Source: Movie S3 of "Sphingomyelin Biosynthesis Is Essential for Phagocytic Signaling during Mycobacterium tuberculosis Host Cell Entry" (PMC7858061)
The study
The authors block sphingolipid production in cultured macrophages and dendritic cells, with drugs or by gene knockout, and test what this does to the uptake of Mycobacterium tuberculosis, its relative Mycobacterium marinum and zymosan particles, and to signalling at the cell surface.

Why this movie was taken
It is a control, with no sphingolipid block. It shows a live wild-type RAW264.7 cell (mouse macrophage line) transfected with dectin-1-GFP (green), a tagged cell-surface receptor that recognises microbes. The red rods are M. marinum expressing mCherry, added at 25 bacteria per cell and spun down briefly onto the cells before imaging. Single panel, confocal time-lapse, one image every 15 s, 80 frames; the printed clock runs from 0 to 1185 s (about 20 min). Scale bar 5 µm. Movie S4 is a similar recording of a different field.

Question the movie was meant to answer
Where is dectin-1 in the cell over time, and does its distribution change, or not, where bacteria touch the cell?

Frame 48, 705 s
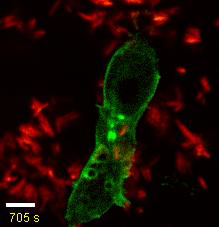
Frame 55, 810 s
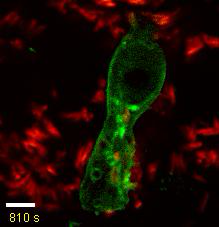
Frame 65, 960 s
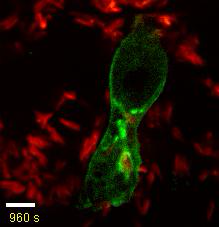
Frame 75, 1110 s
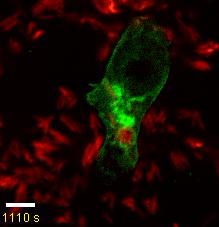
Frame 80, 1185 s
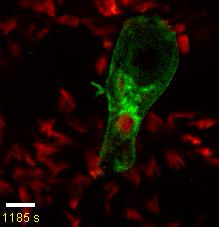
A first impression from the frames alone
Dectin-1 is highest on an already swallowed cargo and stays polarised toward the receptor pool. Seen: rods touching the surface show almost no extra dectin-1, yet minutes after a rod is inside the process its compartment becomes the strongest dectin-1 structure outside the pool. The notes measured about 5-6 times the typical rim at 825-1035 s. The ring is complete at 960-1005 s, then lopsided, with the pool-facing side bright through 1185 s. Known: surface receptors are usually expected to be retrieved from maturing phagosomes. Inference: the pool may deliver receptor-bearing membrane directionally to this phagosome, or the phagosome may return receptor to the pool, so enrichment would be a trafficking event after entry and not recognition at contact. Alternatives are pool membranes pressed against it, the merging folded flap, or overexpression.

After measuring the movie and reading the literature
Bright receptor at bacterial entry, lopsided ring afterwards
In this macrophage a bright, lopsided ring of the receptor dectin-1 surrounds one group of swallowed bacteria, and although receptor was already bright in the membrane fold beside them at entry, the movie cannot tell whether the ring came from that fold or was partly added after swallowing.

A macrophage swallows bacteria by folding surface membrane round them, so receptor on a new phagosome may simply be what the fold contained. The first reader proposed the opposite: little dectin-1 at contact, enrichment minutes after entry, perhaps supplied by the perinuclear pool. Without a membrane marker, depth or photoactivation, the origin cannot be tested here.

The lopsided ring is real, in one of three phagosomes followed in this cell. In all 16 frames from 65 to 80 its pool-facing side is brighter; its brightest point is 4-5 times the rim for most of that time while the typical wall is about twice the rim. Bleed-through is 4%. At frames 66-71 a dimmer gap separates cap and pool, so within the plane the cap is not just the pool leaning on it. Afterwards they cannot be cleanly separated.

Enrichment accompanies engulfment in four of four entries watched, three here and one in Movie S4. Rods that only touch show none (ratio 1.00), though that test misses brief cups. In the key event a ruffled fold is about four times the rim at frames 55-57, before the ring is bright. Combined signal peaks at frames 59-60 and then falls; the phagosome gains nothing over frames 65-71, and the pool does not lose, although a second cup and cell contraction confound the pool.

Two results go against a purely inherited ring. The inner site brightens fivefold over frames 57-59 while the fold is still unchanged. In Movie S4 the right-hand cargo strengthens after entry, from 2.1 to 3.5 times the rim, with a lasting pole that faces no recognised pool. Focus, fusion of the fold or a neighbouring vesicle could explain both, but so could addition after entry.

Ring brightness declines in four of five phagosomes across the two cells, as expected from work on yeast in which dectin-1 leaves from about 10 minutes and is mostly gone by 20. Retention on phagosomes is also known. The source paper reports and pictures contact-site accumulation for both movies, not the later lopsidedness.

My reading is that the fold supplies most of the ring, at about even odds. Directional supply from the pool is possible but unsupported: a pool-facing pole is seen in one of five phagosomes, in one cell. A plain membrane marker in 3D and photoactivation of receptor in the pool would decide.

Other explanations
(1) Receptor is added after entry from some internal source (about 30%). For: S4 right cargo rise; S3 inner-site rise at f57-59. Against: S3 large phagosome does not gain over f65-71; focus shift, a neighbouring vesicle, or fold fusion could give both rises. The narrower version, directional supply from the perinuclear pool, about 10%: pool signal rises rather than falls (35,000 to 62,000, f65-74), though a second left cup and cell contraction confound that; S4's pole faces no recognised pool. (2) Receptor returns from phagosome to pool (about 15% as a contributor). For: phagosome falls and pool rises around f72-74; far side dims first. Against: same confounds; no carriers resolved. (3) Pool membrane lying on an even phagosome: excluded in plane at f66-71 only; possible above or below it, and from f72. (4) Folded membrane without receptor clustering: may account for much of the fold's brightness, undecidable without a membrane marker. (5) Bleed-through, saturation or bleaching (under 3% for S3): checks.

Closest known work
Nearest: PMC2583056 (opened, passages): dectin-1 gathers at Candida cups at 2 min, starts to leave at about 10 min, mostly gone by 20 min. Same: entry enrichment, then loss. Differs: fixed cells, yeast, no polarity in passages read. Left as new: a lopsided ring on a mycobacterial phagosome and one S4 cargo that gains signal. PMC3694848 (opened, passages): same cell line; dectin-1 at the cup cuff with patches outside, very little on fully internalised Candida phagosomes; differs in the persistent cap. PMC9942578 (opened, passages): strong dectin-1 on isolated RAW264.7 phagosomes with Aspergillus conidia, so retention or late accumulation is known; no polarity in passages read. PMC8987071 (opened, passages): a dectin-1a fragment persists in phagosome membranes, so a tag may outlast the full receptor. PMC7618678 (opened, passages): dectin-1 binds mycobacterial alpha-glucan; no receptor imaging in passages read. PMC6438586 and PMC6089528, abstract only: membrane or sorting proteins delivered at phagocytic cups.

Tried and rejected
My first conclusion, that the enrichment order in the reader's account was simply wrong, was withdrawn after a check (inner site rises before the fold falls; S4 right cargo gains). Rim contact test misses visible cups. Fixed pool/phagosome line is contaminated once the phagosome crosses y=146; moving border unreliable from f75. First S4 rim estimate was too dim, redone on the lower membrane. S4 raw green over bacteria is bleed-through even outside the cell. Thresholded components merged pool and phagosome. Inner-spot and fold positions in a check were placed by hand.

